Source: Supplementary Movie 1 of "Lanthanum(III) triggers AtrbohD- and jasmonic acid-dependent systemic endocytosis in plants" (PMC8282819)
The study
The authors spray Arabidopsis leaves with lanthanum chloride (LaCl3), a rare earth salt used in agriculture to promote growth, and study membrane traffic in leaf and root cells and how a leaf treatment might affect the rest of the plant.

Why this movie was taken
It is the live-imaging companion to still images of leaf epidermal cells. The plants express clathrin light chain 1 fused to GFP from its own promoter (pCLC1::CLC1-GFP). Top row: 0 µM LaCl3 (control, labelled LaCl3-0); bottom row: 30 µM LaCl3 (LaCl3-30). Columns, left to right: FM4-64 (red), a dye that labels the plasma membrane and enters cells only by endocytosis; CLC1-GFP (green), which reports clathrin; and the merge, where overlap looks yellow. Spinning disc confocal, one image per second; about 25 distinct images, each held for many video frames. No clock is printed. Scale bars 5 µm. The time between spraying and filming is not stated for this movie; other experiments in the study used 12 h.

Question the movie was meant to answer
How do the plasma membrane and the clathrin label behave over time in leaf epidermal cells with and without LaCl3?

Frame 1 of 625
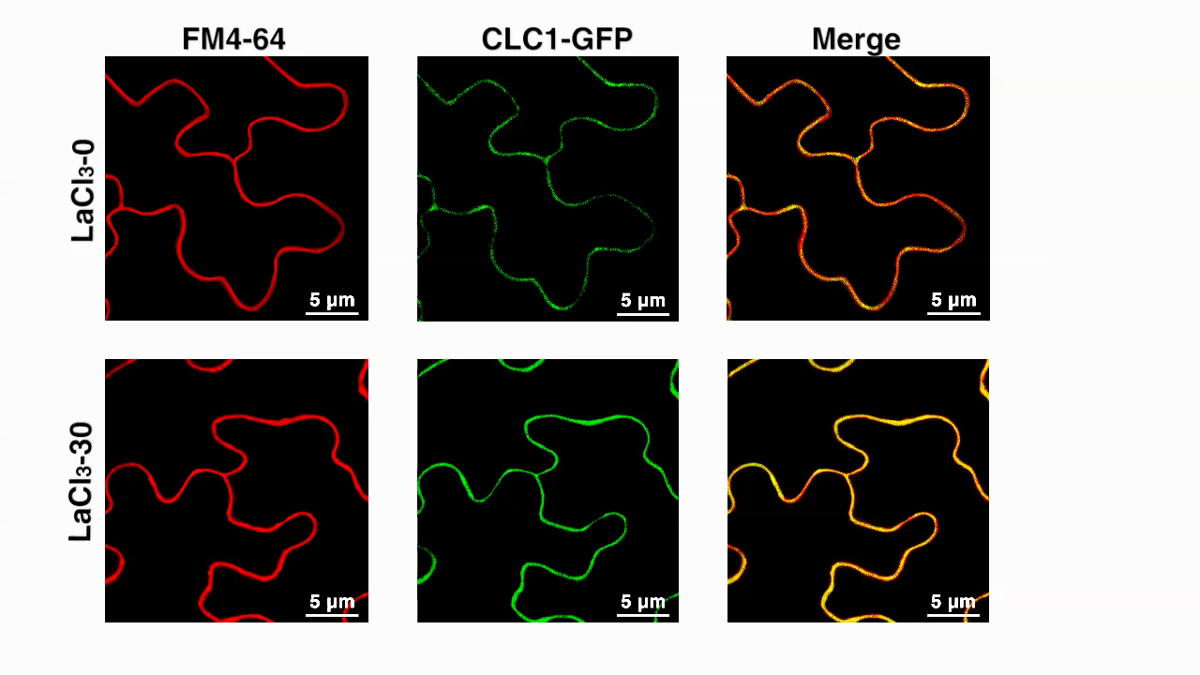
These are pavement cells of the leaf epidermis, whose lobes interlock like jigsaw pieces. Each outline is a shared side wall with two plasma membranes, one per neighbour, too close to resolve here. A large vacuole normally fills such cells, pressing the cytoplasm into a thin peripheral layer, which fits the dark interiors. In plants generally, clathrin light chains join heavy chains in coats that, with adaptors such as AP-2 and TPLATE, bend plasma membrane into vesicles; clathrin also works at the trans-Golgi network. The movie asks whether LaCl3 alters this machinery.

The two leaves already differ. FM4-64 outlines the membranes about equally in both, with no obvious internal dots, so internalised dye is not yet evident in this plane. In the control, CLC1-GFP is faint and grainy along the outline, as expected if clathrin sits in scattered patches. In the treated cells it is stronger and nearly continuous, overlapping FM4-64 much more fully. LaCl3 has probably raised clathrin at or just beneath the membrane, through recruitment, higher CLC1 expression (the native promoter allows this) or slower coat release. More clathrin does not by itself prove faster uptake, and these are different cells, filmed after the response began.

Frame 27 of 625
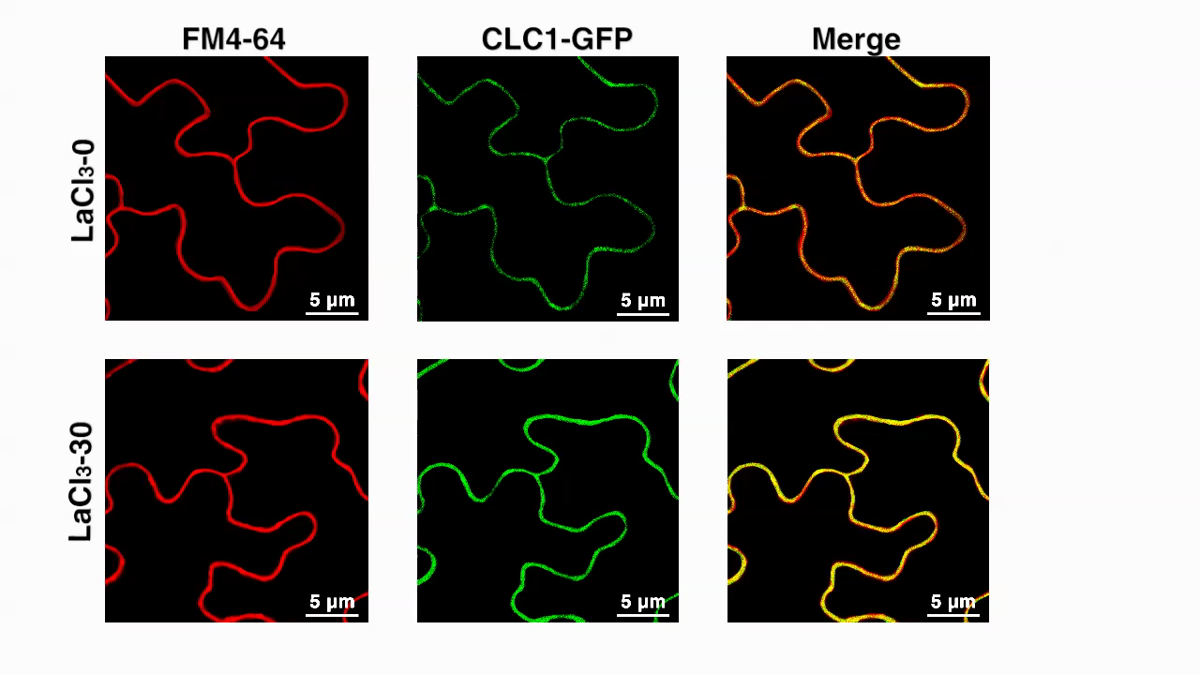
The pavement cells hold their shape and their membrane label over what is probably a single one-second step. FM4-64 traces the same lobes at the same strength in both leaves with no new internal dots, so no dye uptake can be seen here.

CLC1-GFP rises by about a tenth in both leaves, and the control's faint, grainy line fills in. The gain is uneven: some wall stretches brighten by half or more, others fade. Single clathrin coats cannot easily explain stretches micrometres long changing this fast, because in Arabidopsis root cells CLC2-marked coats last about 20 seconds on average (PMC7012609) and individual coats form and leave out of step. A thin, shifting layer of cytoplasm carrying unassembled clathrin, or slight local focus change, is more plausible. Part of the control's shifting grain could still be coat turnover or detection noise, since individual patches cannot be followed in this side view.

The contrast between leaves persists: clathrin remains denser and more continuous along the LaCl3-treated membranes, about 1.7 times the control, consistent with an already established state.

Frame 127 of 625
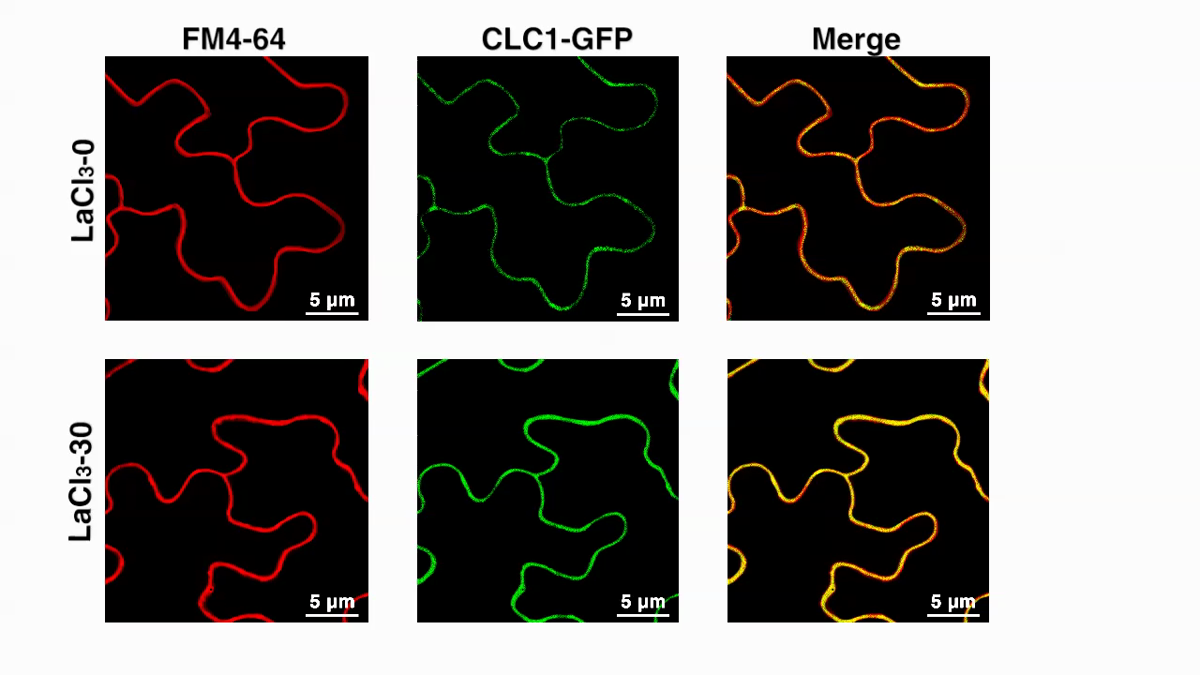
The treated cells now show small local swellings along their walls over about four seconds, while the pavement cell outlines stay put. One beside a three-way junction is gone about a second later; another on a lower lobe lasts longer and ends as a tiny bulge with a dark centre. Both FM4-64 and CLC1-GFP follow these bulges, so they are more than a change in clathrin alone. Cytoplasm carrying organelles past the wall is a plausible cause, since streaming in other plant cells moves this fast. A dye-labelled trans-Golgi network or endosome would carry both markers, but a fold or local separation of the two plasma membranes would too. None is clearly detached from the membrane, so uptake remains unproven.

CLC1-GFP eases by only a few percent from its peak in the treated cells, and the control line climbs further before slipping back to about its level four seconds ago. Both leaves still sit above the first image, so the early brightening has largely held and there is no net clathrin loss to explain. The treated membranes still hold much more clathrin label.

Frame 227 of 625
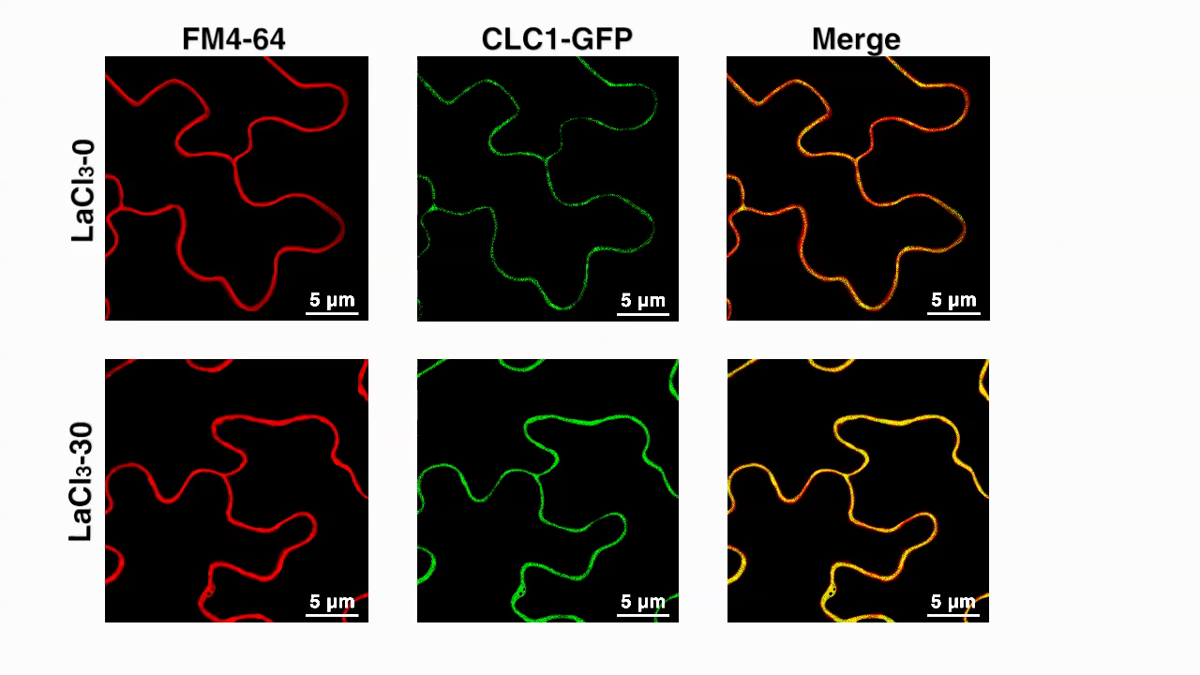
One small membrane-rich structure in the treated cells persists and becomes more elaborate over about four seconds, while the pavement cells keep their outlines. The bulge on the lower lobe, which had one dark centre, now looks like two tiny adjoining rings, still attached to the wall line and carrying both FM4-64 and CLC1-GFP. At roughly a micrometre overall, it is far larger than a single clathrin-coated vesicle, typically under 100 nm in plants. A membrane fold or a cluster of dye-labelled endosomes or trans-Golgi network held beside the wall could explain it; without visible release, it is not evidence of uptake. Another swelling beside the three-way junction is brief, which still suits organelles or cytoplasm moving past.

The control shows no comparable bulge, but one site in one treated field cannot tie it to LaCl3. Its CLC1-GFP stays sparse and patchy beside similarly strong FM4-64, so dye bleed-through is unlikely to explain the treated leaf's denser clathrin label, assuming matched settings.

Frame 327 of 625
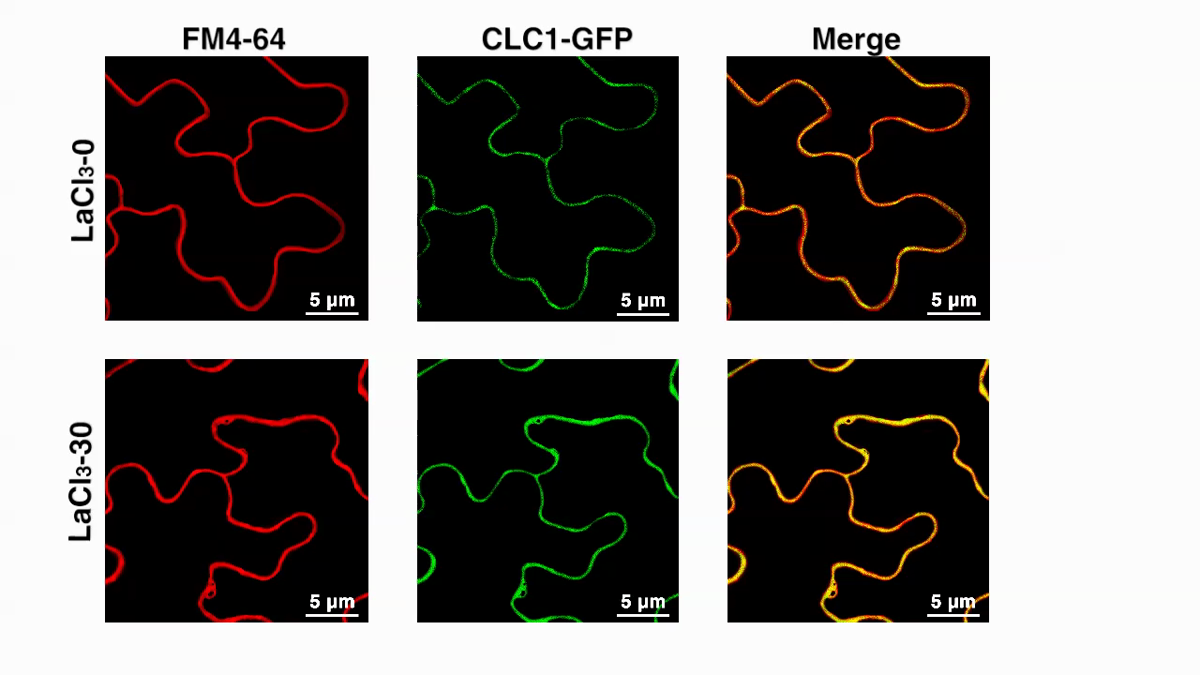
The treated pavement cells now carry ring-like membrane structures at three sites, and all three push into the same cell: the one that fills the upper lobe and surrounds the tip of the long lobe. Over about four seconds, the upper lobe's membrane thickens at its tip, then opens into a small ring with a dark centre; the neck of that lobe thickens and shows the first tiny dark spots; and the older lower-lobe structure enlarges, its main compartment bulging further into the cell. FM4-64 and CLC1-GFP both follow the rims, so dye-accessible membrane and clathrin lie close together around unlabelled interiors.

Their persistence in place weakens passing cytoplasm as an explanation, though it still suits the swelling beside the three-way junction, which comes and goes on a wall shared by the two other cells. Infolded plasma membrane, or enlarged endosomal compartments held at the cortex, are plausible; slight focus drift could also bring existing structures into view. All remain joined to the wall line, so internalisation is not shown.

The control forms no such rings, making a LaCl3 link more plausible, but one reactive cell in one field could differ for other reasons. CLC1-GFP drops on all the main treated walls in the last second while FM4-64 holds, too abrupt for gradual bleaching; a focus or detection change in that channel is likelier.

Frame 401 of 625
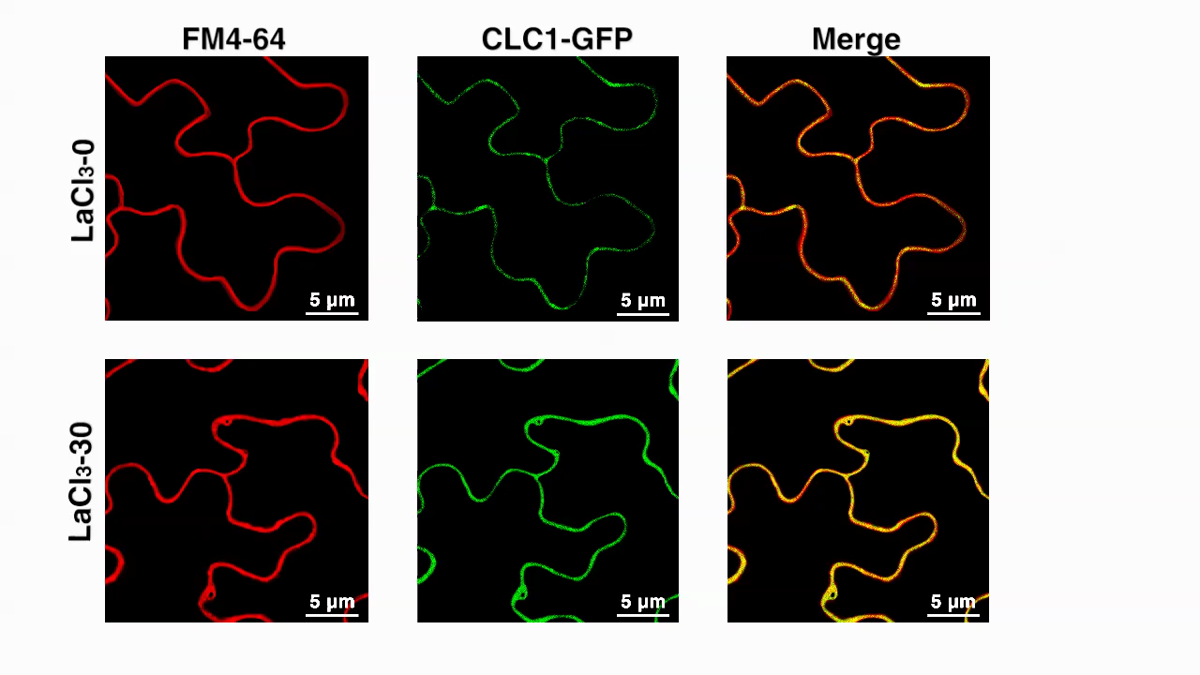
The treated cells keep their three ring-like structures at the same wall sites for about three more seconds, but the rings are remodelling. The lower-lobe structure simplifies from two compartments with a long loop to one rounder ring, the upper-lobe ring stays open, and the neck structure briefly shows two tiny compartments, then shrinks. Rims that stay put yet change shape within seconds suggest pliable membrane anchored at the cortex. Fusion of adjoining compartments, relaxation of a plasma membrane fold, or rotation of part of the structure out of the optical plane could each merge two rings into one. FM4-64 and CLC1-GFP still follow the rims, and none separates from the wall, so release into the cytoplasm remains unseen.

A fourth site begins on the upper flank of the long lobe, where the membrane kinks into a low bump in both markers, again toward the ring-bearing cell. That strengthens the impression of one cell's cortex changing.

CLC1-GFP recovers along the treated walls that had dimmed, so bleaching was a poor explanation for that dip; focus or detection drift is likelier. The control's clathrin label loses about a tenth while its FM4-64 holds, and no rings form there.

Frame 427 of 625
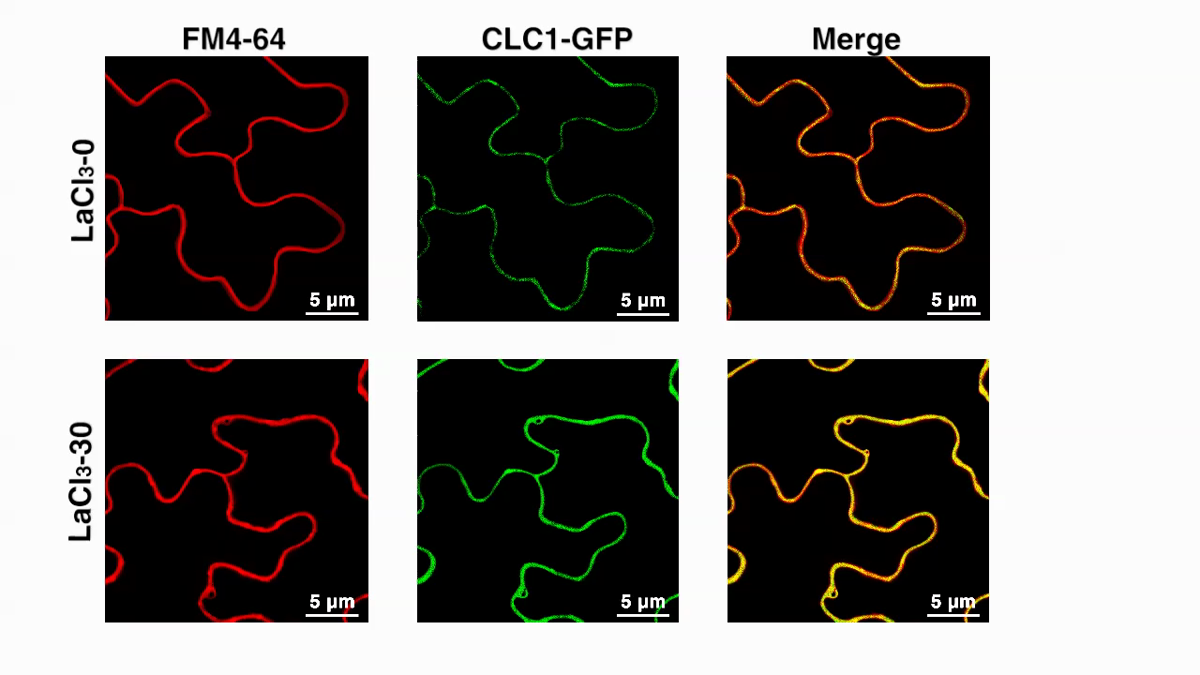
The treated cells keep all three rings at the same wall sites over about one second, while the lower-lobe structure continues to simplify: its thick upper part slims, leaving a smaller, rounder ring. The two markers now match less closely. CLC1-GFP outlines the lower- and upper-lobe rings clearly, whereas FM4-64 falls by about half on their inward-facing rims. Membrane tilting out of focus, or moving between exposures if the channels were taken in turn, could cause this. Alternatively, some rim signal may be clathrin in cytoplasm around an unlabelled organelle, which would make dye-filled endosomes a less secure reading. No ring detaches, so uptake remains unshown.

The wall stretch beside the three-way junction thickens again, in both markers, consistent with cytoplasm or an organelle returning to the same place. The bump on the long lobe's flank grows slightly. On the next hump of wall along from that swelling, CLC1-GFP drops by about 40% while FM4-64 holds, too quickly and over too long a stretch to infer coat loss; locally displaced clathrin-bearing cytoplasm is more plausible. The control's clathrin label does not follow this dip: it stays sparse and rises slightly.

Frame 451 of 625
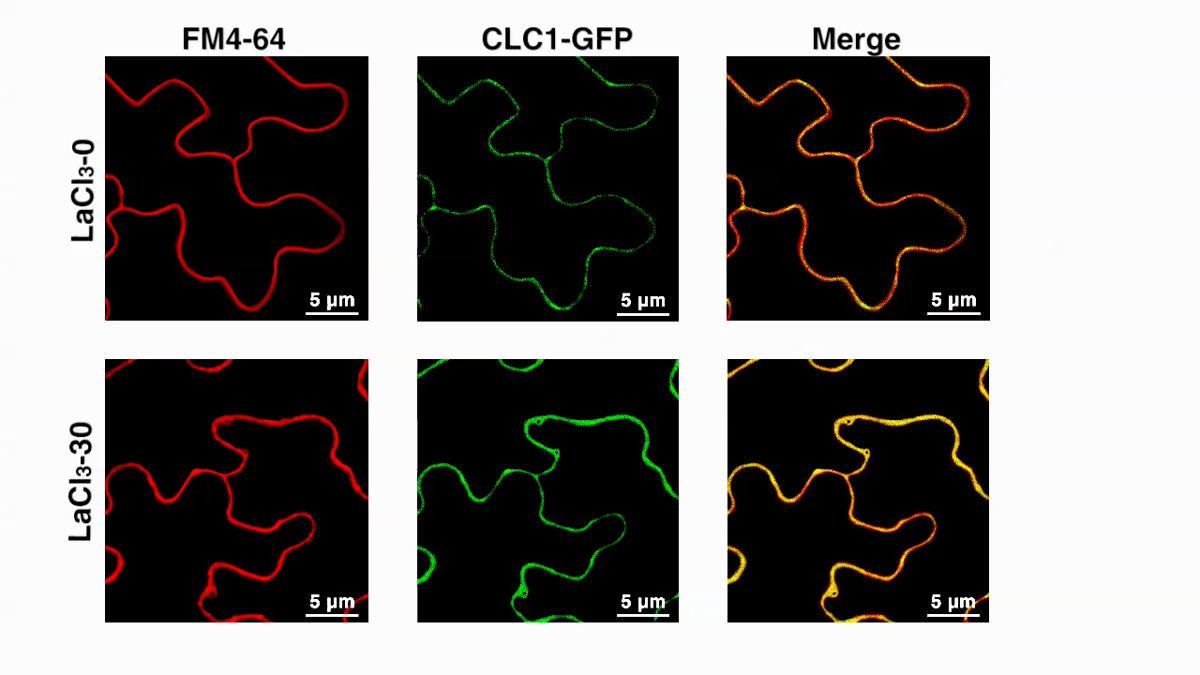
The treated cells hold all three rings at the same wall sites over about one more second, but not all change in the same way. The lower- and upper-lobe rings tighten, with smaller dark centres and thicker CLC1-GFP rims, while the neck ring opens again and its centre is clearer. FM4-64 recovers a little on the two lobe rings but still trails CLC1-GFP on their inward-facing rims, and now also on the neck ring. A mismatch lasting two images at several sites is harder to put down to motion between exposures. Membrane tilt remains possible, as does clathrin-bearing cytoplasm wrapped around an unlabelled organelle; folded plasma membrane and cortical endosomal compartments are not excluded. None is released, and the swelling beside the three-way junction persists.

CLC1-GFP recovers along the treated wall that had dimmed, yet thins at the tip of the long lobe, where FM4-64 also weakens but less. Opposite changes on nearby walls argue against bleaching or a field-wide detection change. Shifting cytoplasm carrying unbound or organelle-associated clathrin could cause them; the FM4-64 loss at the tip also points to local tilt or focus. The control stays sparse and grainy, without rings.

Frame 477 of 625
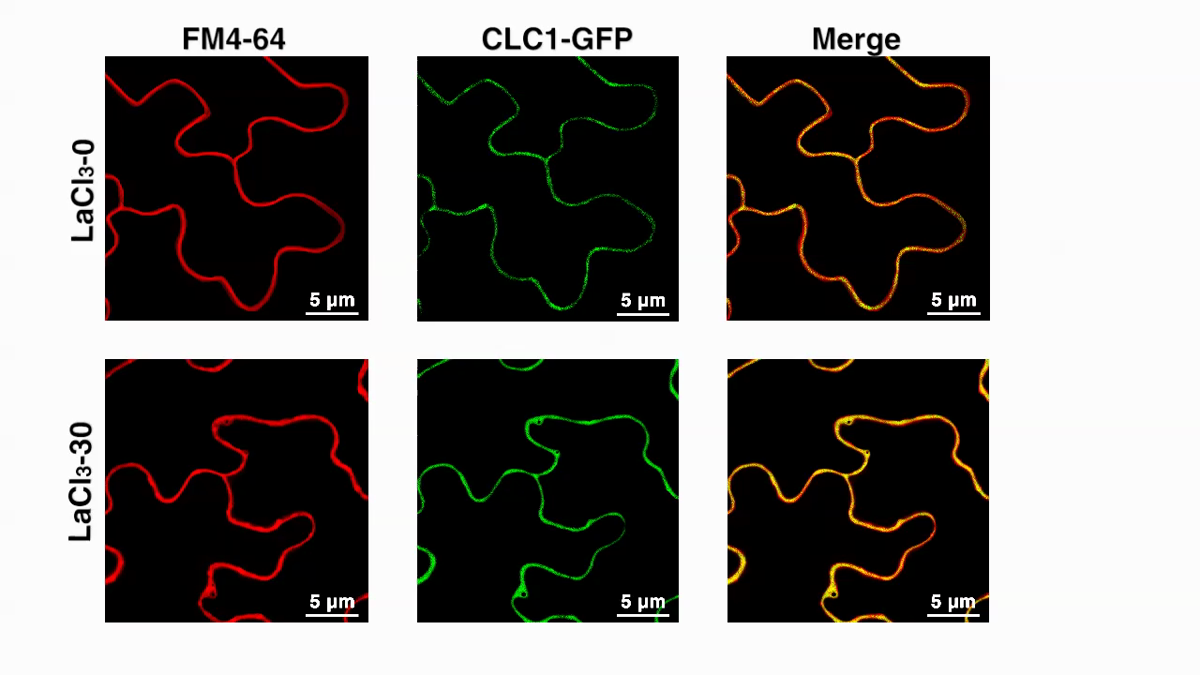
The treated cells keep all three rings at the same wall sites for about one more second, while smaller material beside the walls shifts. The thickening next to the three-way junction flattens after about two seconds, as quick as organelles or cytoplasm moving through the cortex. The bump on the upper flank of the long lobe, present for several seconds, sharpens instead and carries both FM4-64 and CLC1-GFP, so a held organelle or membrane fold fits it better than passing material. The lower-lobe ring keeps a clear dark centre, while the upper-lobe and neck rings narrow slightly. None detaches, so uptake is still not shown.

CLC1-GFP thins along the upper treated wall and its right-hand continuation, by nearly a fifth along this shared wall, and stays weak at the long lobe's tip, while FM4-64 largely holds except at that tip. Thinner cytoplasm or focus drift is likelier than clathrin release at this speed. The control rises slightly, so the treated excess narrows to about 1.4-fold. The control remains sparse, grainy and without rings.

